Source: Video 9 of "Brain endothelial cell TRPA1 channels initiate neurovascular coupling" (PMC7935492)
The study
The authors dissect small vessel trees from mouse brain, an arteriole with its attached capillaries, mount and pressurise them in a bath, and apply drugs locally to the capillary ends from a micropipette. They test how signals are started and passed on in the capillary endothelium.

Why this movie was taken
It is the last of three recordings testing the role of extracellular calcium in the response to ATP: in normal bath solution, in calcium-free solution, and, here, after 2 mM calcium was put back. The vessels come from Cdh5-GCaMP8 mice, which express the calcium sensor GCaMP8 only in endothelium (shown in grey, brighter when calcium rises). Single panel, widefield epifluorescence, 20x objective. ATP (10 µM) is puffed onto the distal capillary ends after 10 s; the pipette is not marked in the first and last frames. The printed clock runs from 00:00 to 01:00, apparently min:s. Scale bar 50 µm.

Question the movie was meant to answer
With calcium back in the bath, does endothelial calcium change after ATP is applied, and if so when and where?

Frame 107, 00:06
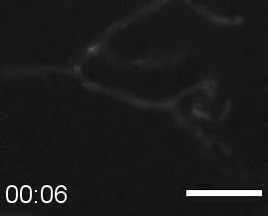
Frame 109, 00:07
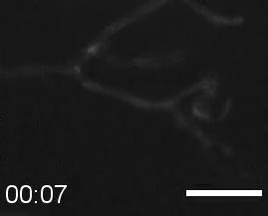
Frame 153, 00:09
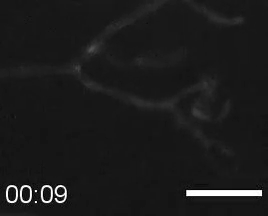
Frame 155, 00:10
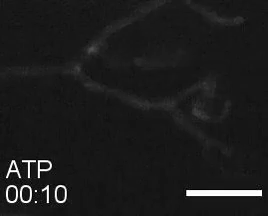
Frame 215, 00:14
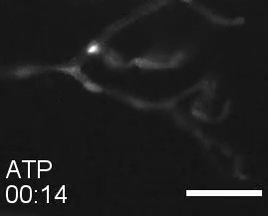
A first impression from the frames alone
One segment gains signal to about 44 s and stays bright while the rest of the tree recovers. Seen: this segment brightens slightly from about 6.4 s, before ATP, then gains slowly to about 44 s and stays more than twice as bright over background to the end, looking brightest toward its free end. The main branches return to rest. The notes report a rise in total signal with only modest narrowing, which argues against focus alone, and report that it stayed flat in the normal and calcium-free recordings. Inference: calcium restoration may have produced sustained entry in these cells, through a damaged cut end or store-operated channels still open after depletion. Bath calcium readdition producing store-operated entry is established in many cells, but an overshoot confined to one segment is not explained by the background. The early start suggests ATP is not the sole cause.

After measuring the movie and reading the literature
One capillary tip stays calcium-bright after others recover
In one recording of one isolated brain capillary tree, one of six vessel ends began to brighten four seconds before the drug puff, rose in steps to more than double and stayed bright while the rest recovered; the signal is real but its cause was not tested.

No recording here separates calcium readdition, damage and spontaneous activity, so the cause is untested. What can be shown is the event itself.

The movie asks whether capillary endothelium answers ATP again once calcium is returned. It does, and most of the tree recovers by about 40 s, the hot spot by 56 s. One of six vessel ends behaves differently: it rises before ATP, reaches about 2.4 times rest at 44 s and is still 2.2 times at 59 s, while the other five ends are back to 0.92-1.03. Width, tip position, background and neighbouring sharpness are stable, and a tall window that would catch blurred light also triples.

The rise does not start at the cut tip. It starts mid-segment at 6.0 s, steps up near 15.7 s as the ATP wave crosses the tree and again near 29.5 s; only then does the tip fill in, half-rising at 31-35 s. The bright stretch is about 28 µm, close to the paper's median endothelial cell length; one cell is an inference.

Several measurements cut against simple accounts. The fork also drifts upward from about 6 s before ATP, then recovers, so the early start is not unique and a shared trigger, such as a leak or disturbance, is possible. In Video 7, same tree and normal calcium, another free end jumps at ATP and is still 3.4 times rest after 52 s; in Video 9 that end recovers normally. A prolonged free-end signal therefore needs neither calcium removal nor lasting damage. Calcium-free Video 8 has none in six ends, and Videos 3, 5 and 6 show none.

Between Videos 8 and 9 this end moved further than any other, and tips are pinned in a pressurised preparation. Yet of two ends that moved more than 3 µm, only this one brightened. I therefore put local disturbance or damage at about 35%, a long spontaneous event at 30%, readdition-driven entry at 18%, ATP or pipette leak at 12% and artefact at 5%.

The paper does not mention the event, and Figure 5I plots only decaying traces. Long-lasting calcium entry beside injured aortic endothelium and minute-long brain capillary events are already described. What remains is one unreplicated instance in one preparation. The unpublished 50 s of baseline, readdition without ATP, a store-operated blocker and a dead-cell dye would decide it.

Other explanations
1. Spontaneous long endothelial event, e.g. a compound IP3-receptor event (about 30%). For: starts before ATP, mid-segment, stepwise, cell-sized; a smaller early rise also occurs at the fork, so spontaneous activity may be present in this recording; sustained events up to about one minute are described. Against: still above 2x after more than 50 s; no comparable pre-ATP rise in Videos 7 and 8.
2. Store-operated or other excess entry after calcium readdition (about 18%). For: this segment does it only in the readdition recording (1 of 3), and early drift is largest there. Against: only 1 of 6 ends; onset is within the recording, not at the bath change, whose time is not given; Video 7 has a prolonged free end without prior calcium removal. Not tested.
3. ATP or pipette leak before the pulse (about 12%). For: segment and fork both start near 6 s, suggesting a shared trigger; the second step at 15.6-15.9 s falls within the ATP wave. Against: the strongest ATP responders (hot spot, middle vessel) stay at 0.97-1.05 until 10 s; the third step and tip rise come 12-25 s after the pulse.
4. Focus, movement or coding artefact (about 5%). Against: tall-window sum triples, stable width, tip and background. No reference label, so not zero.

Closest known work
Nearest opened: PMC3851245, injured rat aortic endothelium: an initial peak, then long-lasting calcium entry in surviving cells beside the lesion through connexin hemichannels; the NO it supports is insensitive to the store-operated blocker BTP-2. Same: prolonged, confined calcium near an injury. Differs: large artery, deliberate scraping, peak then decay rather than a stepwise rise starting mid-segment.
PMC10441279 (opened), brain capillary endothelium: describes IP3-receptor events from brief proto-events to sustained compound events of about one minute, citing Longden 2021. Same: cell type, local long events. Differs: no readdition, no free end. The cited paper PMC8294755 could not be opened.
PMC13738708 (opened, abstract only): laser injury waves with a distinct first ring of cells.
PMC10213911 (opened): heterogeneous injury profiles; warns of contraction, focus and perfusion-change artefacts.
PMC13320711 (not opened; abstract): heterogeneous calcium activity in skin capillary endothelium.
Left as new: one instance of a stepwise, mid-segment, sustained rise in a brain capillary free end after calcium return. Searches on store-operated entry in brain capillary endothelium and calcium overload after calcium-free perfusion gave no direct match.

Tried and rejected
Focus change: tall window, width and neighbours argue against it. Drift within the movie: at most 0.3 px. Saturation: none except the speck at frame 461. Global or coding steps: mean signed change of the other vessel blocks stays within 0.23 grey levels per half second before ATP and around 30 s, against 3-5 levels in the segment. Tip-first entry at the cut end: rejected by the onset map. 'Nothing else starts before ATP': rejected, the fork does too. 'Displaced ends brighten': only 1 of 2. 'Prolonged free ends only after readdition': rejected by Video 7. Detector check: ATP responders 314 of 360 blocks in Video 9, 170 of 476 in Video 7, 0 of 339 in Video 8; late blocks above 1.5x were 22, 2, 0, and the Video 7 count is low because its dim free end mostly fell below the detector's baseline threshold.

